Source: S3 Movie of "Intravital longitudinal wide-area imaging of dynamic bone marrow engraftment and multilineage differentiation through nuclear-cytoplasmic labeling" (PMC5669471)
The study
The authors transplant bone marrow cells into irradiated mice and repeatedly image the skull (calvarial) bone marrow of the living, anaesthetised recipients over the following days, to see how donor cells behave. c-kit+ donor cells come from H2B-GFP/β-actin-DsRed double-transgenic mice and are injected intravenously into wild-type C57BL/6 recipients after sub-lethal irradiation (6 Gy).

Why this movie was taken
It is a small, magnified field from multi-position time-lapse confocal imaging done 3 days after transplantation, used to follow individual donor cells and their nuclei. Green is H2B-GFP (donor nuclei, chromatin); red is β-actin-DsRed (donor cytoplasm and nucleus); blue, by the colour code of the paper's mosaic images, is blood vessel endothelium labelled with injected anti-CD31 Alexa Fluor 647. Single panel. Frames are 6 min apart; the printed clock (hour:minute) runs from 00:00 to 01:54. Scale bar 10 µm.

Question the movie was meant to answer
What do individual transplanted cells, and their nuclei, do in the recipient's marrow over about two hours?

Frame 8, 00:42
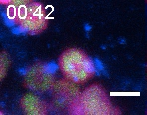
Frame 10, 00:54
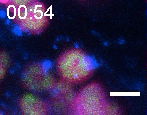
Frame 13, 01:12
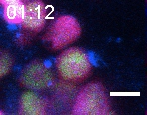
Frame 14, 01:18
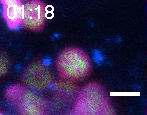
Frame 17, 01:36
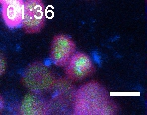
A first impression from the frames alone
A small CD31-channel spot may persist in the mother through mitosis and pass to only one daughter. Seen: from 00:36 a small CD31-channel spot recurs near the lower edge or lower half of the mother's chromatin (00:36 to 01:18). From 01:24 to 01:48 similar signal lies against the lower daughter's chromatin, while the upper set shows none at 01:24-01:30. The label at the upper daughter's edge after 01:42 comes from a neighbouring body, so it is separate. Established: endosomes and lysosomes can be inherited unequally in dividing blood progenitors. Inference: internalised antibody, or labelled membrane carried by the mother, may have gone to one daughter, a natural inheritance tag. The spot is near noise level, so continuity between frames is a guess.

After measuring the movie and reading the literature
Blue spot near one daughter, inheritance unproven
In one dividing transplanted marrow cell a tiny vessel-dye spot overlies the mother and later one daughter nucleus, but it nearly fades into the noise just before division and nothing shows it is inside the cell, so stained material lying beside the cell is the likelier reading.

What cannot be tested comes first: these are single flat images every six minutes, so neither the speck's depth nor its identity through division can be checked. The case is one division of one cell.

A transplanted marrow cell rounds up and divides, and the first reader suspected that a speck of vessel label rode into only one daughter. The speck exists. It is visible from 00:18, earlier than reported, at the mother's lower rim. From 00:30 to 00:54 it is about three to four and a half times the strongest peak in an undividing donor cell, though other peaks inside the dividing cell come closer. After anaphase, blue signal lies over the lower nucleus in five of six frames and over the upper nucleus in none. GFP leakage does not explain this, because the upper chromatin is bright too.

Two results narrow the claim. At 01:12 the speck is no stronger than other grain in the same cell (29 against 28), so continuity is a guess. And from 01:36 another blue body, as strong or stronger by 01:42, lies at the upper daughter's edge. It was set aside as a neighbour; without that choice, only two of six frames are one-sided.

My preferred reading, inferred, is host vessel label beside the cells. The speck first sits at the edge of a large blue body that overlay the mother and ended outside her. After division it is steadier in the field than relative to the lower nucleus. The lens, 40X NA 0.6 through bone, would blend material above or below the cell with its interior.

Several measurements go the other way. Red cytoplasm does not dim at the speck, it seems to sit in a chromatin gap early on, it moves from rim towards centre before division, and loose background spots become rare late in the movie. These keep uptake alive.

Of 11 other divisions located in S1 and S2, none clearly repeats this; one has a blue body at one edge, and several cannot be scored. S1 includes this same recording.

Fig 4B prints the division without marking the blue material, and the text passages read do not mention uptake. Unequal inheritance in blood stem cell daughters is known from culture. An injected label inherited in living marrow would be new, but is not shown.

Verdict: a real speck, a one-sided nuclear position in five of six frames, inheritance undecided, with projection of host label more likely (about 60%).

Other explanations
1. Internalised label carried by the mother and passed to the lower daughter; about 20%. For: rim-to-centre motion in projection, no red dip, chromatin gap in frames 6-8, one-sided nuclear signal in 5 of 6 frames. Against: noise-level at frame 13, looser relation to the lower nucleus in frames 15-20 (an organelle need not follow the nucleus, so not a refutation), no clear spot in S1 after frame 20, 0 of 11 other divisions.
2. Two different objects joined by eye, one in frames 4-11 and one in frames 14-19; about 17%. For: frames 12-13 near grain, jumps of roughly 4 px between frames 13 and 16. Against: positions stay close.
3. Noise or bleed-through only; about 3%. Against: peaks exceed control-cell maxima in every frame 6-20. Red bleed is real and rises (blue/red 0.88 to 1.19, frames 15-20) but is diffuse.

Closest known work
Nearest opened: PMC11178505 (passages), unequal segregation of signalling proteins in cultured mouse blood stem cell daughters; it cites Loeffler 2019 and 2021 for asymmetric division with a role for lysosomes and mitochondria. Same: unequal inheritance at blood stem cell division. Differs: culture and defined markers. PMC7663432 (passages): asymmetric proteins in cultured HSC daughters; cites asymmetric partitioning of lysosomes and autophagosomes. The Loeffler papers were not found in my searches or opened. Search abstracts only: PMC8836802 (lysosomes, human neural stem cells); PMC8825582 and PMC11602546 (irradiation damage to marrow vessels). What would be new: injected vessel label taken up and inherited by one daughter in living marrow. This is not established here.

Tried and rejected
H2B-GFP bleed-through: rejected. Random noise: rejected for frames 6-10 and 15-19, not for frame 13. Automatic track of a second S1 division locked onto the white arrow in frames 7-9 and onto another object by frame 10, so those numbers are discarded and only pictures used. Following the spot in S1 after frame 20: no clear residual, but a bright passing cell and falling blue signal limit this. The whole-cell centre used in a check is unreliable because neighbouring cells entered the mask; a check nucleus centres are used instead.

